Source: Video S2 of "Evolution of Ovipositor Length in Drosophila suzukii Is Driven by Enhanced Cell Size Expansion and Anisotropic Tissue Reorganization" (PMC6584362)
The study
The authors compare the egg-laying organ (ovipositor) of D. melanogaster and D. suzukii and ask which cell behaviours in the pupa set its size and shape. The ovipositor forms as a pair of plates, each made of two cell layers.

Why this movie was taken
It is a live overview of one unperturbed D. melanogaster female pupa ovipositor plate (external layer; the other plate is out of view), from 36 to 59 h after puparium formation. The line carries E-cad::GFP knock-in and Sqh::mCherry; the single grey channel is presumably E-cad::GFP, marking apical cell outlines. Frames are maximum projections of 40-50 confocal planes 0.8 µm apart, taken every 7 min according to the methods. No clock is printed. Movies from two individuals are joined, so the orientation changes slightly at the join. Proximal and the abdomen are left, dorsal is top. Sensory precursor cells, recognizable by size and shape, lie at the plate margin; pupal cuticle is also visible, at the bottom at first. Scale bar 5 µm.

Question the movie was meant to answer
What happens to the plate's shape and position, and to its cells, over this period, and are any cells eliminated from the layer?

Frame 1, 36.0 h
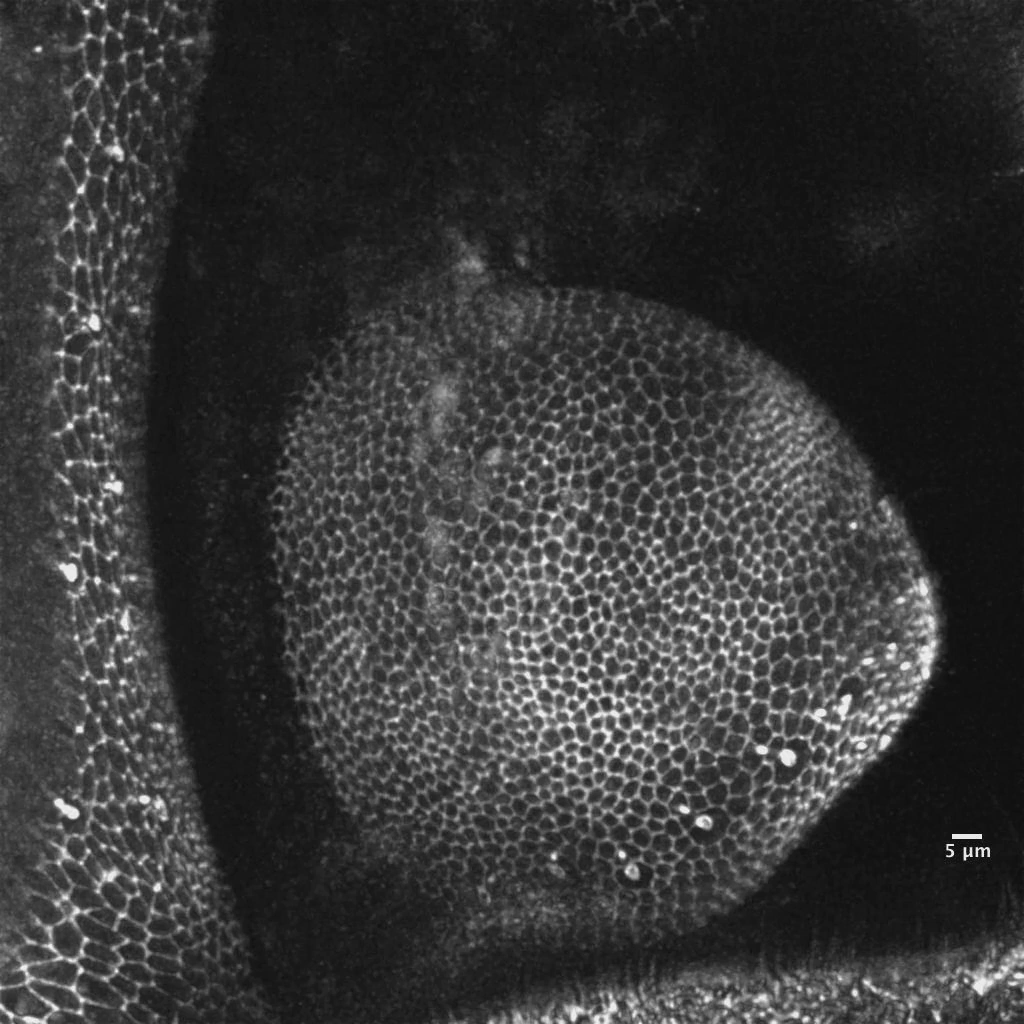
The ovipositor plate is a folded epithelial sheet, and this view shows its external layer. E-cadherin joins neighbouring cells at their apical adherens junctions, and the actomyosin attached to those junctions lets the cells change shape, exchange neighbours or squeeze a cell out while the sheet stays sealed. In other fly epithelia, such as the pupal wing and notum, anisotropic tension and anchorage to the overlying cuticle help direct such remodelling. The movie can test whether this plate lengthens by cell shape change, rearrangement, division or loss.

At 36 h the plate is still a blunt, rounded lobe, roughly 110 µm both along and across the proximal-distal axis, with a slight distal point. Its E-cad::GFP outlines form a continuous mesh of small polygonal apices, typically only about 3 µm across (7-8 µm² in area) and not clearly stretched along one axis in the centre; the crowding near the edges probably reflects the sheet curving away. Sensory organs are already being specified along the ventral-distal margin: compact, E-cad-rich apices, several paired small and large, sit within larger, darker cells, probably the shaft and socket-type progeny of precursors. In the adult, each plate carries a row of 11-16 peg-like teeth [PMC9116418], which these organs probably become. The abdominal epithelium, with larger cells, lies across a gap. One frame cannot reveal elimination, but no holes interrupt the layer.

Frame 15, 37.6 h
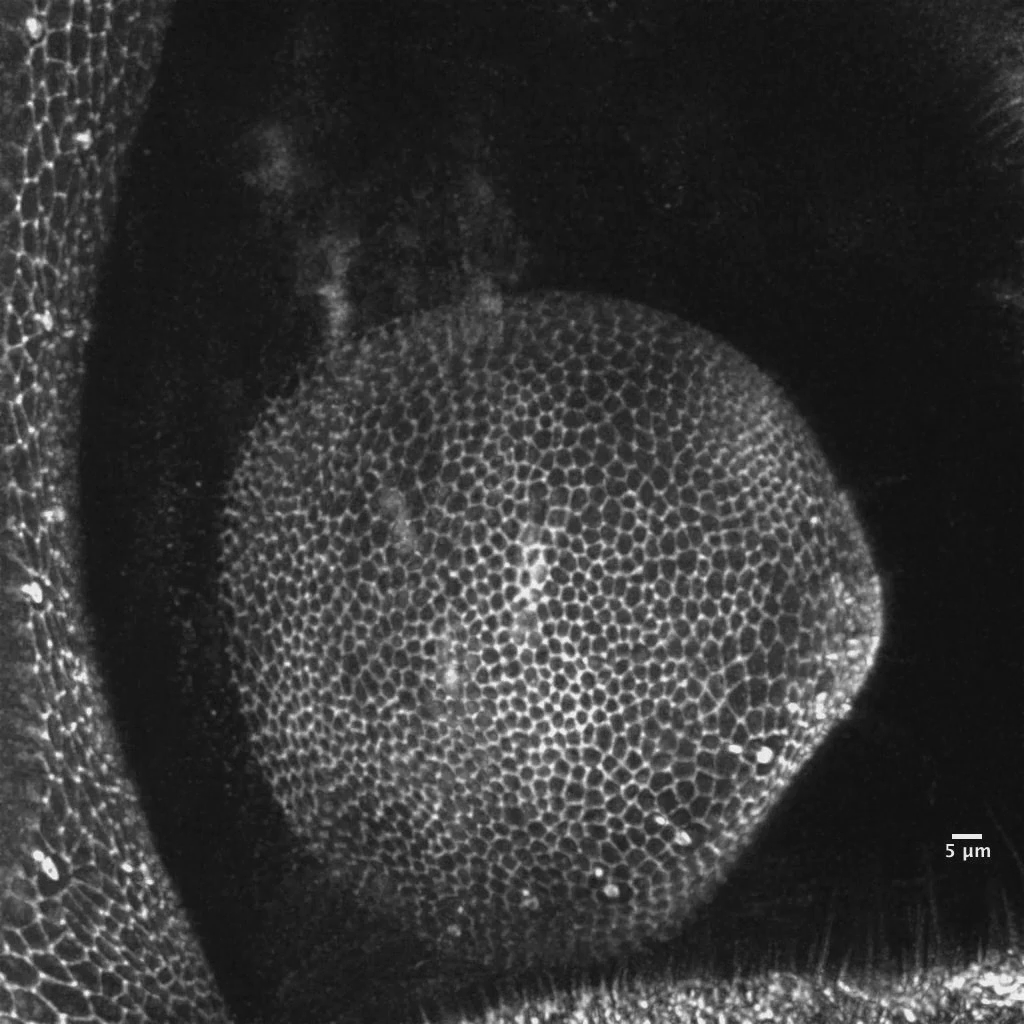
The plate retracts proximally while its external epithelium begins to spread. Its tip and its proximal edge both move about 8-9 µm toward the abdomen at a steady pace, and the abdominal epithelium recedes by a similar amount. The ventral pupal cuticle shifts about 4.5 µm the same way, so roughly half of this retraction may be drift shared with the cuticle; the rest is movement of the tissues relative to it. That remainder fits the terminal epidermis being drawn inward and carrying the plate with it, though force generated within the plate is not excluded.

The plate has not lengthened: it is still about 108 µm long, its outline has become slightly rounder, and the sheet has turned its tip about 3° dorsally. Inside that unchanged outline, however, the apices enlarge: the same mid-plate cells gain about 9% in area (7.7 to 8.3 µm²), and those toward the distal margin about 30%. The paired sensory organs meanwhile sit closer to the ventral-distal edge. The sheet is therefore probably expanding apically and rolling over that edge, or flowing distally; because the spread so far lies mainly along one axis, tilt toward the viewer could also contribute. The E-cad mesh remains sealed, and I see no clear elimination or division, although brief events could be missed.

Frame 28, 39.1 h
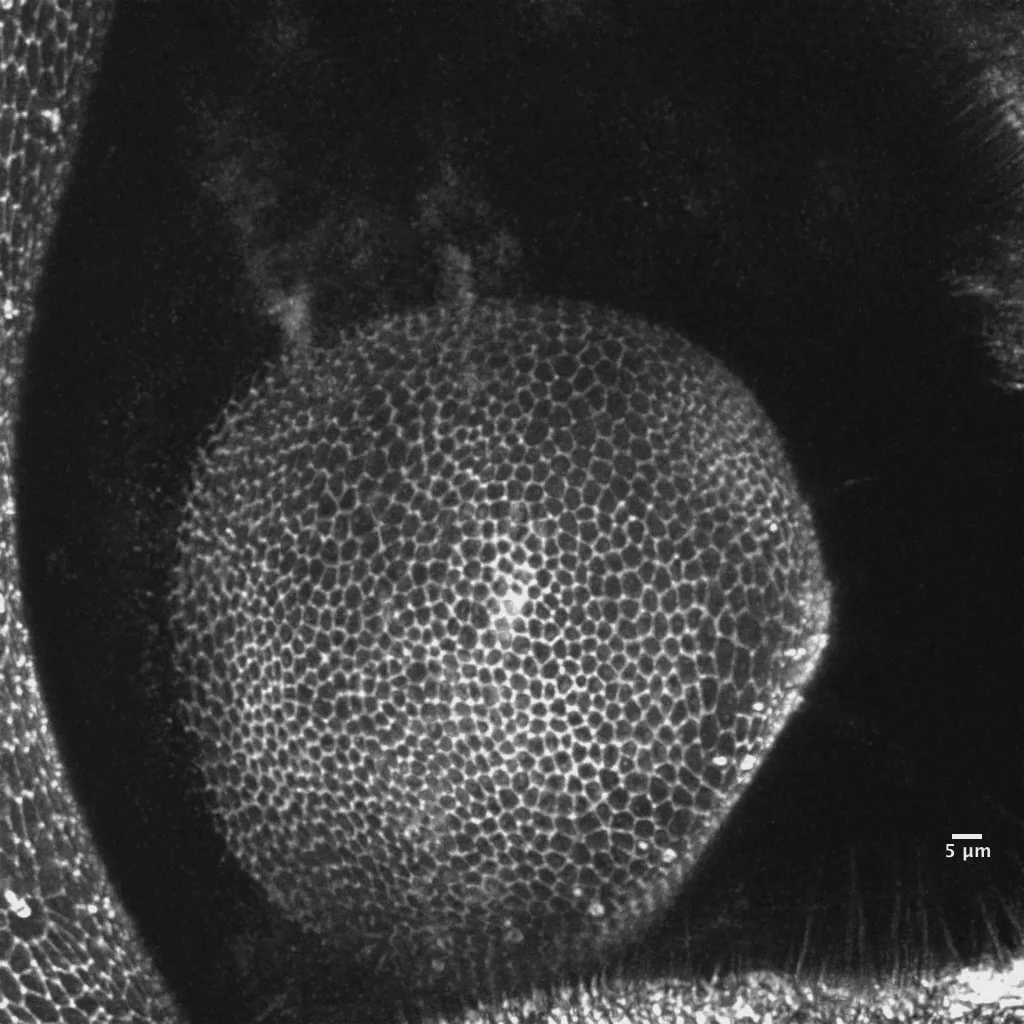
The plate keeps retreating toward the abdomen at much the same pace while its apices continue to enlarge. Its tip and proximal edge each move another 8 µm or so, leaving its length near 110 µm. The abdominal epithelium recedes at least about as far, so the intervening space widens or holds and the abdomen is clearly not being closed onto the plate. The ventral cuticle again shifts about 3.5 µm the same way and spiky cuticle-like material enters distally, so part of the movement is probably drift shared with the cuticle, and the rest may come from a pull through the plate's proximal attachment.

The external layer does not move rigidly with its outline. The large ventral-distal sensory organs shift only about 3 µm proximally, ending nearer the margin, while less crowded apices become visible on the proximal flank. These edge changes fit the plate rolling or tilting. Rolling does not explain the centre, though: mid-plate cells gain another 8% in apical area (8.3 to 9.0 µm²) and move apart by about 4% along both axes, which points to real apical expansion, as expected if the cells flatten. The E-cad mesh stays continuous, with no convincing elimination or division.

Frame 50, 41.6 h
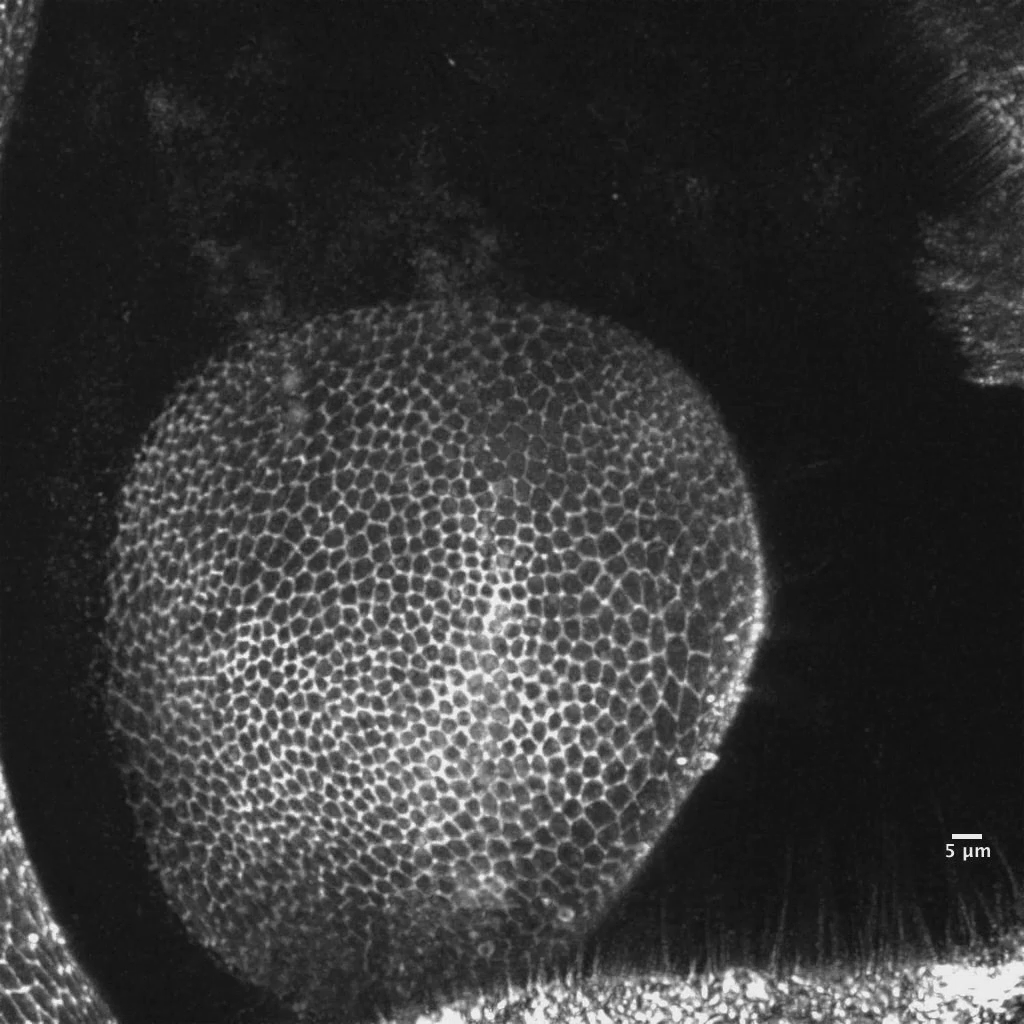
The plate keeps withdrawing toward the abdomen without lengthening, while its cells go on enlarging apically. Its tip and proximal edge each move another 10-11 µm in 2.5 h, so length stays near 107 µm and the pace is slightly slower than before. The visible abdominal epithelium recedes by a similar amount, consistent with a pull through the proximal attachment. Both the distal and the ventral cuticle shift about 4 µm the same way, so drift shared with the cuticle probably explains part of the retraction, not all of it.

The external layer again lags its outline. The ventral-distal sensory organs move only about 6 µm, and one nearby pair slips around the margin; this is loss from view, not elimination. Broader, clearer apices emerge on the proximal flank and the pointed tip rounds off, as rolling or tilting would produce. The middle of the sheet also gains about another 8% in apical area with unchanged cell shape, and distal apices reach about 11 µm², so true expansion accompanies the roll. The cells rearrange a little as well: beside a ventral sensory organ, two neighbours part between about 39.4 and 40.2 h and a third cell fills the gap between them. The E-cad mesh stays sealed, with no convincing elimination or division.

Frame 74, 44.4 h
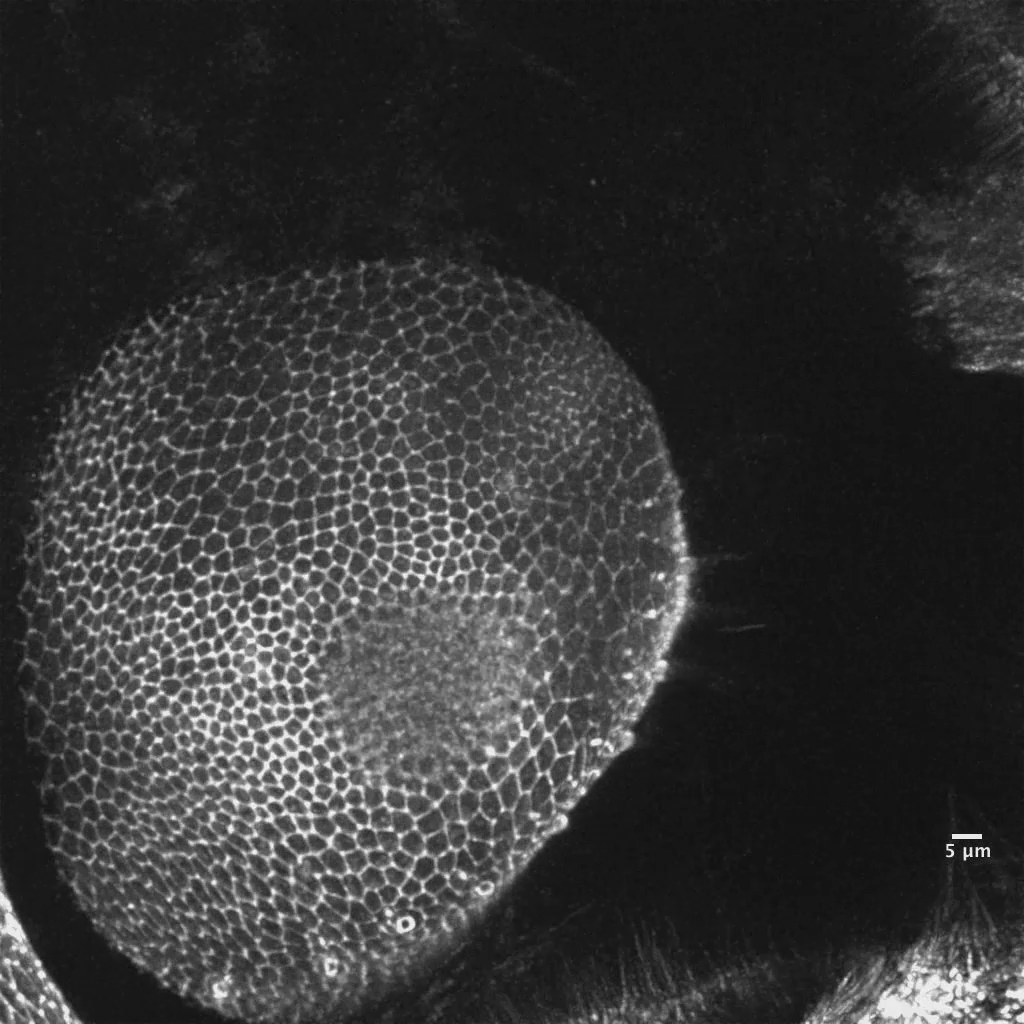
The plate pulls further toward the abdomen without lengthening: its tip and proximal edge each move about 13 µm, with a spurt in the last half hour that also carries it a few µm dorsally. The distal cuticle shifts only 2-3 µm, so most of this is tissue movement. The visible ventral abdomen recedes only about 5-6 µm and the gap narrows, so my idea that the abdomen leads does not hold here; the pull may come from the plate's attachment or internal tissue.

The ventral and distal sensory organs now travel with the outline, and further ring-shaped and paired organs appear along that margin, so the earlier roll has stalled or slightly reversed. From 43.9 h the plate's most raised area loses its apical mesh and looks grainy, probably because the apices have bulged above the imaged stack. Neighbouring cells keep their regular shapes and do not converge on it, which argues against mass elimination, but individual losses there cannot be judged. Elsewhere the layer stays sealed, with no convincing elimination.

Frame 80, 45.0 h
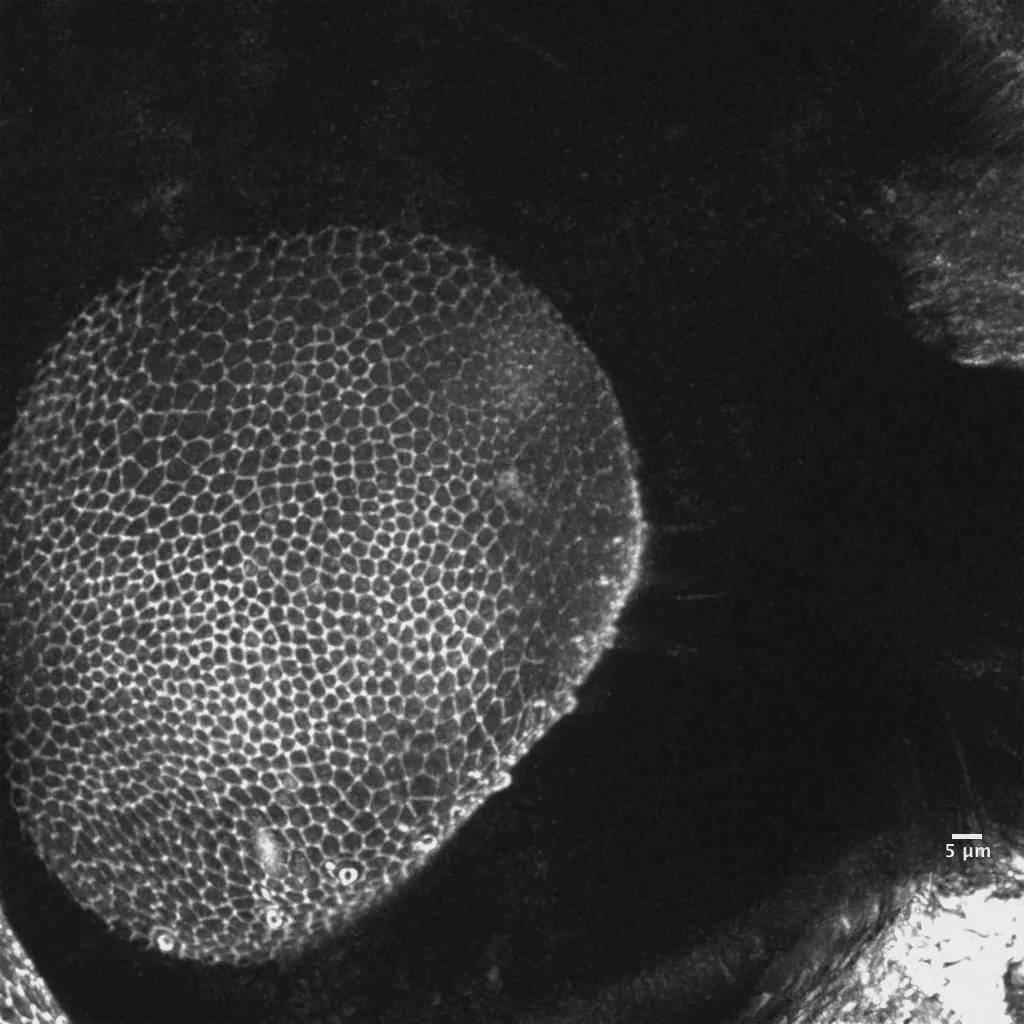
The plate now slides proximally and dorsally at a steady, much faster pace, with little internal deformation. Several ventral sensory organs each shift about 12 µm in 0.7 h and keep their spacing. The visible abdominal epithelium and dorsal-distal cuticle hardly move, so neither whole-pupa drift nor an abdomen leading the plate explains this. The ventral spiky cuticle shifts about as far in the same direction, perhaps through a mechanical link or a shared push from below. The cause, possibly internal pressure or muscle, is not visible.

The grainy area regains its sealed mesh of small polygonal cells, with no scar or converging neighbours, supporting the idea that the apices had bulged beyond the stack. A new elongated smear near the ventral organs stays in place while cells slide past, so it probably lies in the overlying cuticle and is not an extruded cell. I see no convincing elimination. The proximal edge now reaches the limit of view, so length can no longer be measured reliably.

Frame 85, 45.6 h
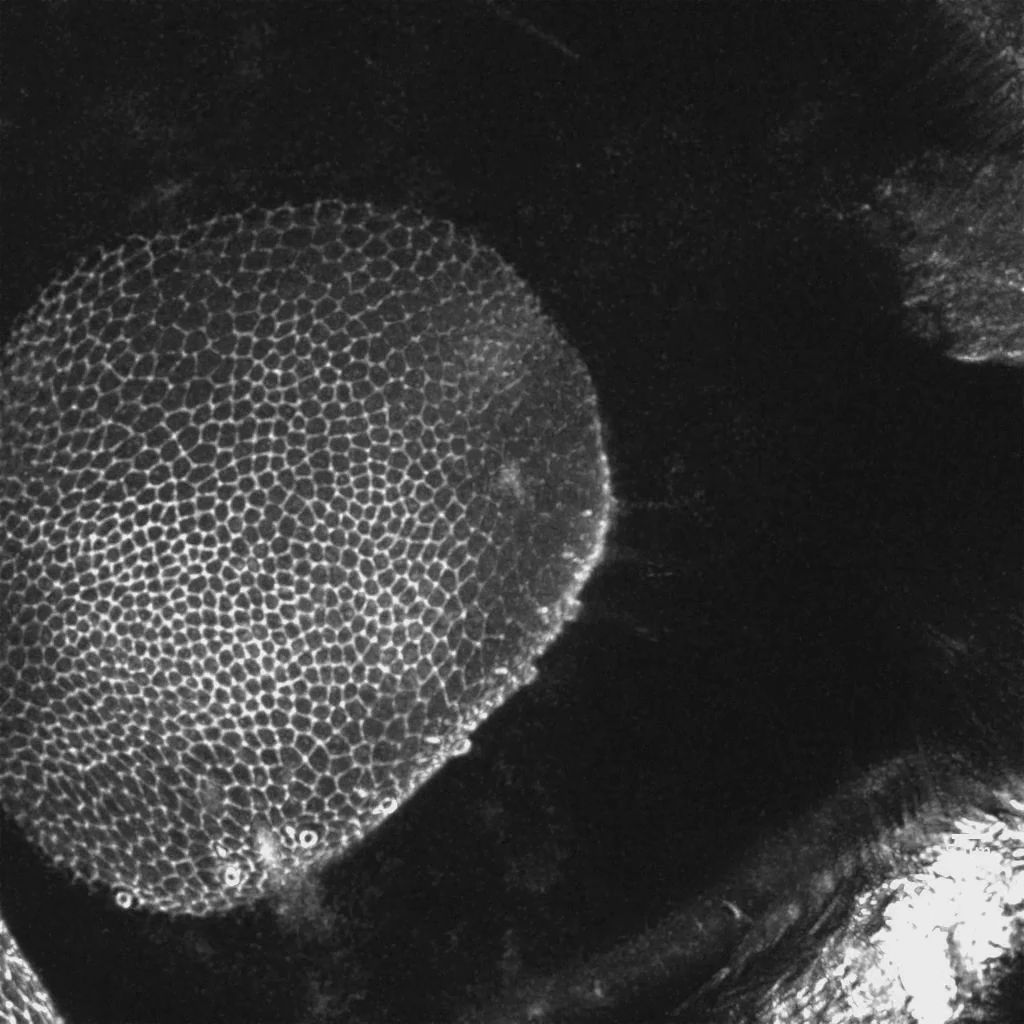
The plate keeps sliding proximally and dorsally at much the same fast pace, about 9-10 µm in 0.6 h along the ventral margin, where the sensory organs hold their spacing. The dorsal margin advances only about 5 µm, so the visible outline shortens dorsoventrally by roughly 3 µm. That slight mismatch could reflect tilting or rolling, but mid-plate cells also lose about 3% of their apical area and sit slightly closer together, so a small contraction of the sheet may contribute. The visible abdomen and dorsal-distal cuticle stay almost still while the ventral spiky cuticle advances again, so a shared push or link remains possible.

The ventral smear again stays fixed, and its haze now extends beyond the epithelial edge, strengthening the view that it lies outside the cells, probably in cuticle. A diffuse spot nearer the distal edge is equally fixed. The distal-dorsal grainy patch also lags behind the cells, so its texture probably depends on height or contact with overlying material, not on dying cells. The E-cad mesh stays sealed, with no convincing elimination or division.

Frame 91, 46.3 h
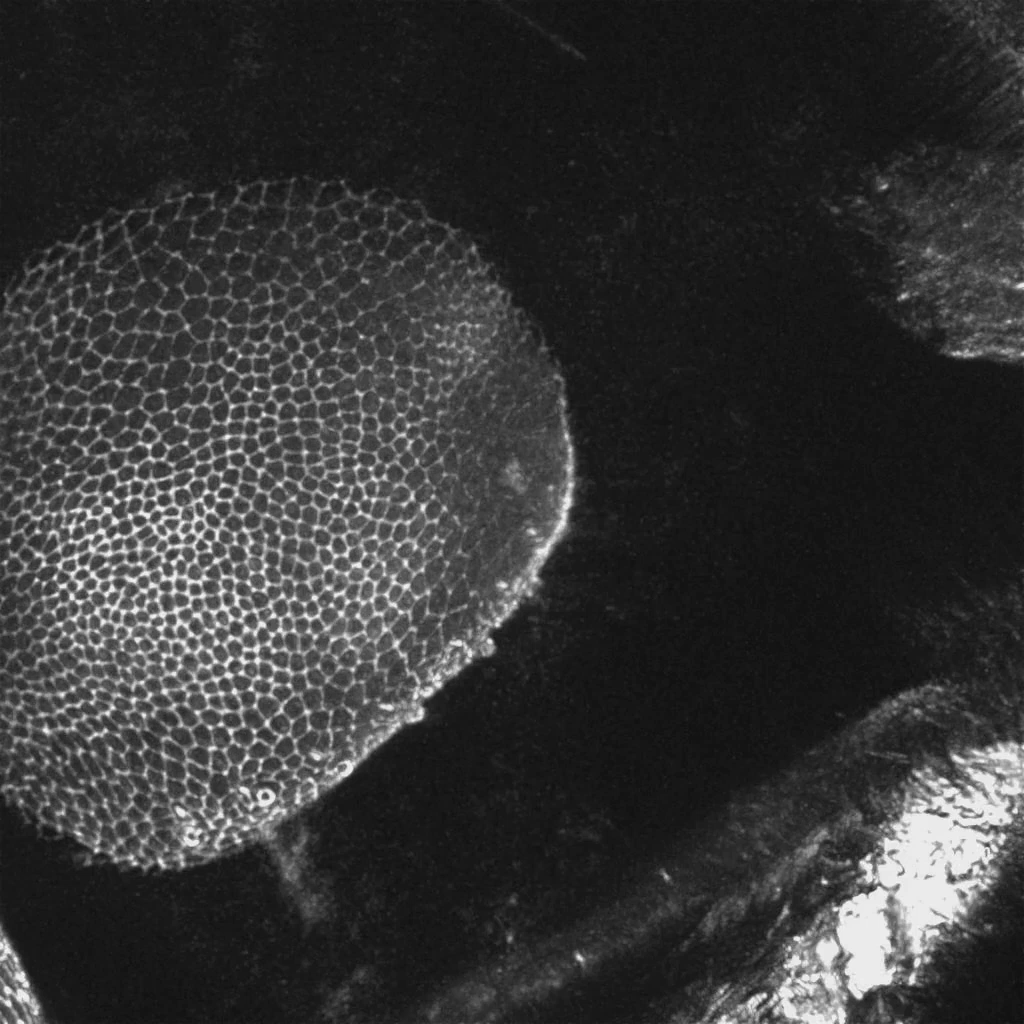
The plate keeps sliding proximally and dorsally, and its external sheet now clearly contracts as it goes. The same mid-plate cells lose about 8% of their apical area in 0.7 h (to roughly 8.2 µm²) and move closer together along both axes without becoming elongated, so the surface is condensing and not merely turning away. The cells may be narrowing apically or growing taller, or the sheet may be relaxing as a stretch on it is released; the movie does not show which.

The ventral sensory organs travel another 9-10 µm with spacing preserved, so the margin itself does not shorten, and the tip retreats about 6-7 µm. The dorsal margin advances only about 4 µm against 7-8 µm ventrally, so the visible outline narrows again; contraction and some rolling probably both contribute. The most proximal ventral organ fades as it reaches the edge, more likely turning out of view than being eliminated.

The ventral spiky cuticle keeps pace with the plate, while the dorsal-distal cuticle hardly moves and the visible abdomen recedes only slightly. That still suggests a shared push or a link, whose source remains hidden.

As the plate slides away, most of the ventral smear is left beyond the epithelial edge as a streak. It is therefore not an extruded cell; it is probably cuticle or matrix, conceivably a strand touching the margin. The distal spot also stays fixed. The E-cad mesh remains sealed, with no convincing elimination or division.

